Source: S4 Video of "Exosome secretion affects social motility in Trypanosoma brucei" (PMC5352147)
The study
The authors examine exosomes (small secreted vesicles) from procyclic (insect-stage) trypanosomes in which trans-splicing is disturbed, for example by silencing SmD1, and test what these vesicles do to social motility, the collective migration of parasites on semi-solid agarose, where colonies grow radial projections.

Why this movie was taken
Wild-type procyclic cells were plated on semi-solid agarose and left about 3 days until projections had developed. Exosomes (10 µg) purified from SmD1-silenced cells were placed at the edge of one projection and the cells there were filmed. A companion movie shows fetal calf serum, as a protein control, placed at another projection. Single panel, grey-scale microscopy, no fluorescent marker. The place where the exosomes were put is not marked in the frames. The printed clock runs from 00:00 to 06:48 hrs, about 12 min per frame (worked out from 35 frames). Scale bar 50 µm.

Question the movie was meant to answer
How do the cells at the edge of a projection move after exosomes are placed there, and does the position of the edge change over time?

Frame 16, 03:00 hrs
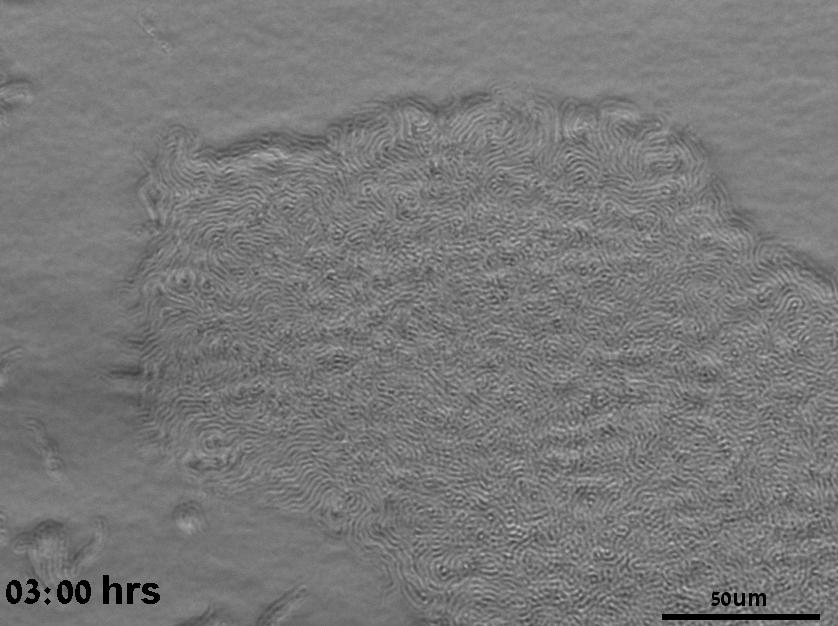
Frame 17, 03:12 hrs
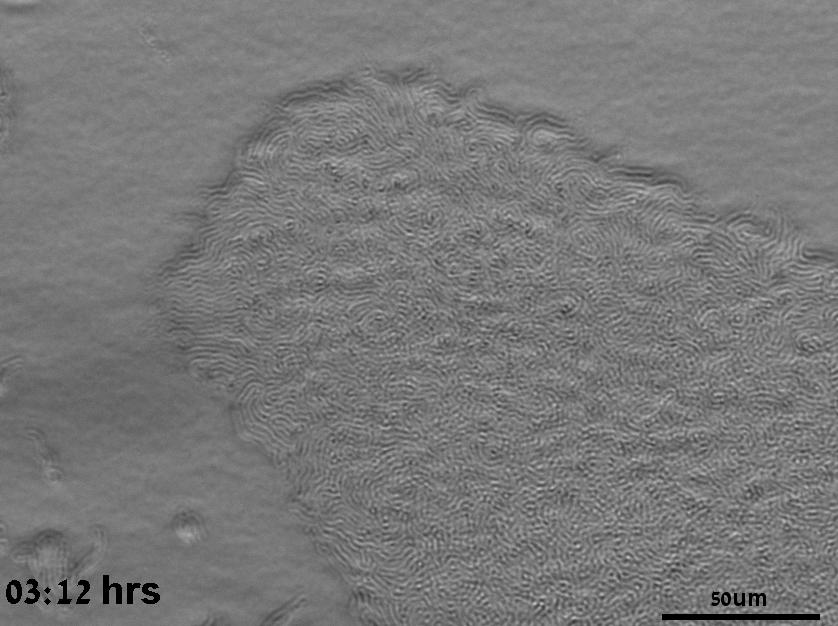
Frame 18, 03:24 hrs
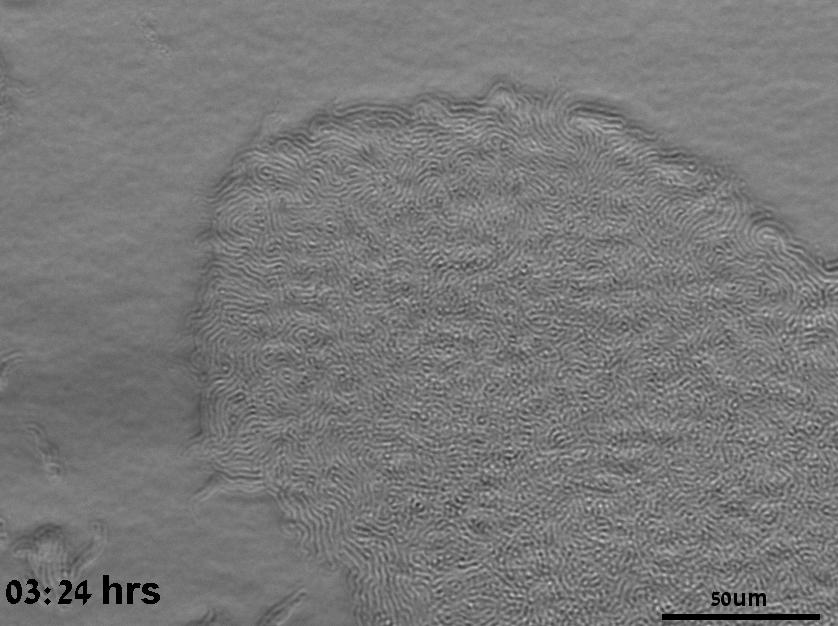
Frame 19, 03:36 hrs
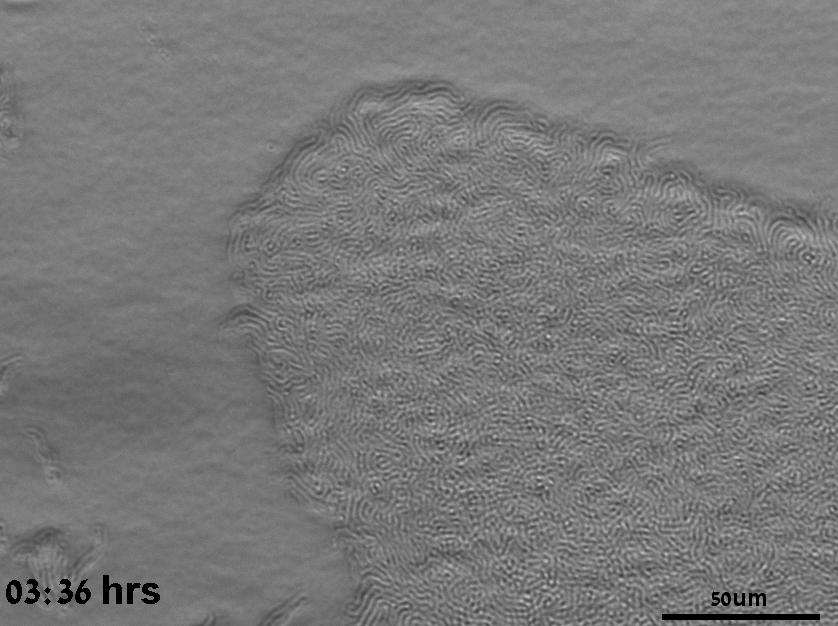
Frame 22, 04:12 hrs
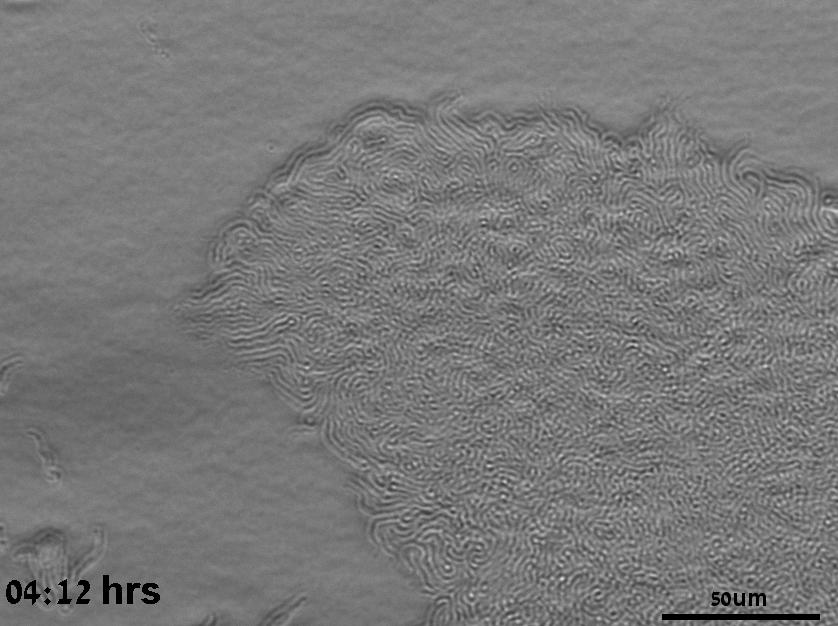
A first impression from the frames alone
Lasting withdrawal from the chain side begins only after about three hours of expansion. Seen: the projection first sends out an arm and a broad head. It covers its largest area at about 02:48-03:00, then loses the head and ends at roughly a third of that area, far behind its earlier chain-side border. Established: other work shows that projections can avoid one another, and links steering to cAMP and pH responses. Inference: a direct, diffusing repellent should act strongest early. The delay would instead suggest slow accumulation, relay between cells, altered metabolism, or a turn unrelated to exosomes. The application site is unmarked and there is no pre-treatment record, so the cause is open.

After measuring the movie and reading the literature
Parasite projection holds, then withdraws after three hours
In one movie, a finger of migrating trypanosomes near added exosomes holds its ground for about three hours and then withdraws, as the paper already says in words, but a single movie with no view of the exosomes cannot show what sets the delay.

What cannot be tested comes first. The exosomes are not visible, nothing was filmed before they were added, and this is 1 projection in 1 movie. The cause of its retreat and of the lag is therefore open.

What is seen is real. A sheet of trypanosomes enters from the lower right, sends an arm to the left, absorbs loose cells and forms a broad head. Its area stays at 0.56-0.59 of the field from 01:24 to 03:24 and falls to 0.218 by 06:48, 37% of the maximum. Fixed debris moves only micrometres.

The stated timing is only partly right. There is a plateau, with 01:36-01:48 as large as 02:48-03:00. Net loss begins at 3.3-3.5 h (range 2.9-3.7), but the arm is lost and the upper-left border moves back from 01:48-02:00. The lower flank retreats, returns and retreats again. The delay depends on where one looks, which weakens the argument from delay to relay or metabolism.

Controls favour an exosome effect more than I first thought. 0 of 4 serum, untreated or damaged-exosome movies retreats. At plate scale, projections stay farther from exosomes than from serum in three replicates (Fig 11B). I had proposed a plate-wide change at three hours, because the serum movie slows near 3.1 h. Testing it row by row went the other way: smooth slowing fits better in 4 of 5 rows and the hinges scatter from 1.4 to 3.7 h. I withdraw that claim.

Two observations still count against simple repulsion. In S8, 0 of 1, the projection grows along and past heat-shock exosomes without withdrawal that I could see. In the stills of an untreated projection an edge does withdraw, at about 40 um/h by eye, like the 40 um/h fitted here, and retraction of untreated streams is in print. A small field cannot separate repulsion from a cell mass moving elsewhere.

The source paper reports the order of events: cells 'first moved forward but then retracted back'. I found no onset time or measurement. Two Fig 12A labels seem wrong by eye: the still printed 2:24 resembles movie 04:00 and the one printed 1:36 resembles 02:36.

Verdict: a real event already in the paper. What is left is its timing, measured once, and a figure-labelling point. The mechanistic reading of the delay is untested.

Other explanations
(A) Relocation or spontaneous withdrawal unrelated to exosomes, about 35%. For: S10 stills, 1 of 1, show an untreated edge withdrawing from 11:29 to 28:49, about 40 um/h by my eye estimate, like S4; earlier work reports untreated streams that retract. Against: 0 of 4 controls did so in the movies opened; S5's tip moves forward 241 px in 4.5 h without a pause; S10 was seen only as stills.
(B) Slow accumulation, relay or altered metabolism, the first reader's idea, about 12%. For: net downturn at about 3.3 h. Against: onset ranges from 1.8 h to over 3 h with position; no marker.
(C) Plate-wide change at about 3 h (drying, temperature, colony state), about 6%. I favoured this at first because S3's area hinges at 3.1 h. The follow-up test went against it: S3 is better fitted by smooth slowing with a 2 h time constant (residual 0.0020 against 0.0042), and row-by-row hinges scatter from 1.4 to 3.7 h, with smooth slowing better in 4 of 5 rows.
(D) Drift, focus or segmentation, under 2%.

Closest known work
Nearest: PMC5352147 (source, passages and Figs 10-12 opened). Same event, in words. Left as new: only the timing, its dependence on position, and the apparent mislabelling of two stills.
PMC7987620 (Krueger 2021, passages read): untreated colonies on agarose; after drops bud from tips, 'the stream of cells left behind retracted or rolled off further'. Same: withdrawal, no exosomes. Different: whole-dish scale, no edge kinetics.
PMC2813273 (Oberholzer 2010, passages read): projections halt or divert near other groups (about 0.5-1 cm); pseudopods intermittently break down and reform. Different: no added vesicles, no hours-long withdrawal.
PMC8807625 (Shaw 2022, passages read): reorientation between communities, pH gradients; cites the exosome repellent. No delayed retreat in the passages found.
PMC7426175, PMC11653114, PMC4214818, PMC6379439: abstract openings only.

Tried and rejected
Went against my first reading: the shared 3 h switch in S3 and S4. The S3 test favours smooth slowing, so I dropped it and moved weight to exosome repulsion, also because 0 of 4 controls retreat and Fig 11B has three replicates. Otsu segmentation was ragged in frames 12-18 and replaced; a check returned nothing. Across three thresholds frames 6-12 vary with linked debris, while frames 13-35 agree within about 0.03. The correlation of last-occupied time with distance from upper left (0.73) was rejected as evidence for a source there, since geometry forces it. S10 could not be opened (limit), so only its stills were used; an unlisted folder other10 was left unread. S8 was judged by eye only, at lower magnification and with a field shift between frames 49 and 61. Five searches found no timed study of exosome-induced retreat.

